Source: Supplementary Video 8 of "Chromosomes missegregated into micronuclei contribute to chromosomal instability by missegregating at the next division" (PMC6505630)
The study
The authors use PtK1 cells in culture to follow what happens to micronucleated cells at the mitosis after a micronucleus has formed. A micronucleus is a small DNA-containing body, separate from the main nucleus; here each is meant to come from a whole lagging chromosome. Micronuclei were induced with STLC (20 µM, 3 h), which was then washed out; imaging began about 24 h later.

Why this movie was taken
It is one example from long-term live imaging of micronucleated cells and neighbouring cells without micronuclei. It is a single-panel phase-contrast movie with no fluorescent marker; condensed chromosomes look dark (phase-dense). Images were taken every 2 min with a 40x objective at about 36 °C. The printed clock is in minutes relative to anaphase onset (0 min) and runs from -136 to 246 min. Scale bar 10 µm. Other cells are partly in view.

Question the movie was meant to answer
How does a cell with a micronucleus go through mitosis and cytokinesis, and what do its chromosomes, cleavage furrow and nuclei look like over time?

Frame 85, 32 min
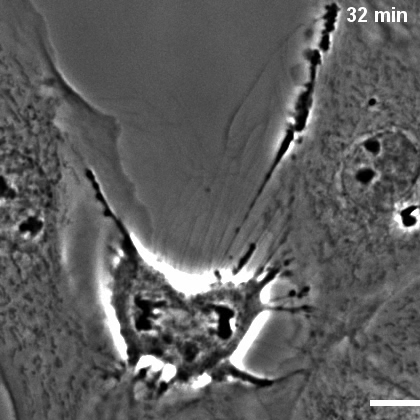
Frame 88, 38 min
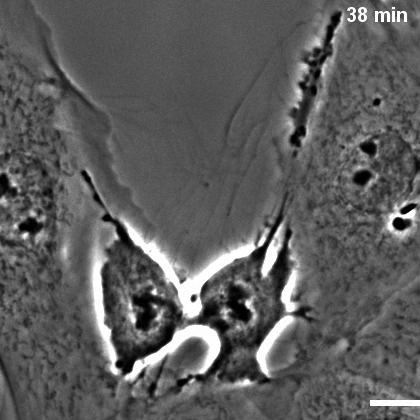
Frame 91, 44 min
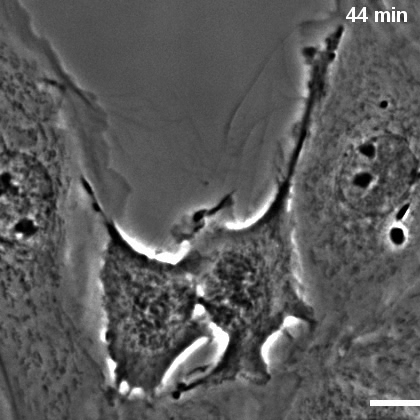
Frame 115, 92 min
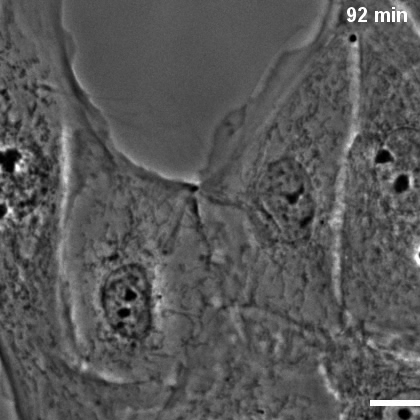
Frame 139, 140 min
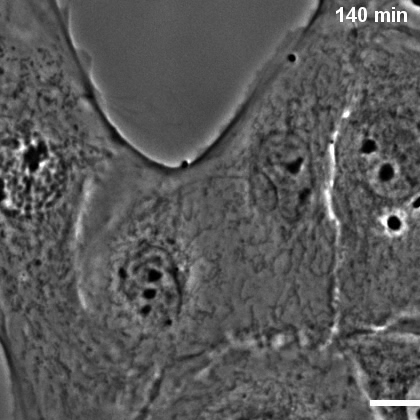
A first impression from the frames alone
Cytokinesis fails late and abruptly, over 70 min after the furrow closed and after the daughters had spread apart. Frames: the furrow shrinks to a dense spot by 44 min, nuclei re-form, and the nuclei move to about 36-39 µm apart. The daughters' border is still traceable at 114-118 min, is mostly gone by 120 min, and is absent by 124-140 min, while borders with other cells stay visible. Established: chromatin in the bridge can delay abscission and lead to furrow regression. Inference: material trapped in the bridge blocked abscission until the bridge membrane gave way. Two features are unusual. The daughters' pulling apart did not finish abscission, and loss took minutes after a long stable phase, as if a latch (midbody anchor or chromatin tether) failed. A weak midbody, fusion after abscission, or a flat overlapping junction would look similar.

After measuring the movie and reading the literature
Division failure is real and already published
One cell carrying a micronucleus almost finished dividing, kept a thin border between its two halves for over an hour, then lost that border within about 4 minutes and ended with two nuclei in one outline, as the authors themselves report.

Cause and mechanism cannot be tested here: the movie has no membrane, DNA or midbody label. What follows is one cell in one movie.

The micronucleated cell separates its chromatids at about 26-28 min on the printed clock and closes its furrow to a dense dot by 40-44 min. The printed zero is near nuclear envelope breakdown, not anaphase onset as the legend says.

The daughters flatten and their nuclei move apart, to at most 34 um, less than the 36-39 um first claimed. The border changes in two steps. At 68-74 min its bright edge goes, leaving a thin dark line that is patchy below. The line stays above all null paths in 15 of 15 sampled frames at 76-118 min and reaches the null level at 122-124 min. The neighbour's border stays strong, and there is no focus or stage jump. A looser test with a free endpoint shows the same drop but is not specific before about 96 min or after 128 min, when it rises again, probably because the left nucleus moves into the search area.

Two other signs coincide. The lower border, held up near row 292, begins to recoil at 118 min, and the nuclei turn from separating to approaching at 120-122 min, ending about 11 um apart in one outline. Late furrow regression to a binucleate cell is the best reading. Fusion after abscission is unlikely but not excluded.

The proposed latch is not shown. The strands the authors mark as trapped chromatin fan from the dot toward the nuclei. The right-hand one is weakly detectable in 10 of 10 frames after border loss, but only in 16 of 23 before it. The paper says the chromatin has left the cortex and midbody remnant by 130 min, so release of chromatin and failure of a membrane anchor both remain open.

The features called unusual have precedents: pulling apart delays abscission (PMC9730121), and chromatin bridges cause regression hours after anaphase (PMC3343085).

Above all, the source paper reports the event. Figure 7A-B is this movie, and its legend points out the quick disappearance of the furrow after 118 min. Figure 7C shows four micronucleated cells with regression at about 1-2 h and none without micronuclei; Figure 8 draws the outcome. None of four other movies repeats it, though only two were long enough to tell; in Video 3 the border is measurable at 5 of 6 times up to 231 min. The observation is sound, its cause is inferred, and it is already published.

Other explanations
1) Fusion after completed abscission (about 0.04): not excluded, needs a dye test; no scission is seen. 2) Flat overlapping junction that only lost contrast (about 0.05): explains the 68-74 min drop, but not the recoil and nuclear reversal at 118-122 min; needs a membrane label. 3) Focus, drift or display artefact (<0.02): tested and rejected. 4) Furrow never closed to a narrow canal, a partial septum retracting (about 0.1, overlaps with the main reading): cannot be told apart in phase contrast. 5) Weak midbody unrelated to chromatin (about 0.1-0.2 as the cause): not excluded in one unlabelled cell; against it, the paper reports no regression in non-micronucleated cells (Figure 7C).

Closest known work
Nearest: PMC6505630 (opened), the same cell, event and time. PMC3343085 (passages opened): human mammary cells with chromatin bridges become binucleate by furrow regression 4.6-12.0 h after anaphase; same kind, later, bridges from telomere dysfunction or DNA breaks. PMC8699595 (review, passages opened): chromatin in the canal, delayed abscission, regression perhaps by loss of membrane anchoring. PMC9730121 (review, passages opened): pulling apart raises bridge tension and inhibits abscission. PMC5192180 (abstract only): DNA in the furrow plus checkpoint failure gives binucleate cells. Left as new: only the within-minutes match of border loss, recoil and nuclear reversal in one cell, and the clock offset.

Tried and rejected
Focus, shift or splice as cause: rejected. Contrast loss alone: rejected as the full cause. Repeat in Videos 1-4: none clear, two not informative. Free-endpoint border test: confirms the drop, but is unspecific before about 96 min and after 128 min. My earlier statement that strand breakage was ruled out as the trigger: narrowed, since attachment to the midbody was not tested and the paper reports detachment by 130 min. My earlier count for Video 3 (6 of 7) was wrong; it is 5 of 6. Lower-border values after about 134 min may follow another edge and were not used.

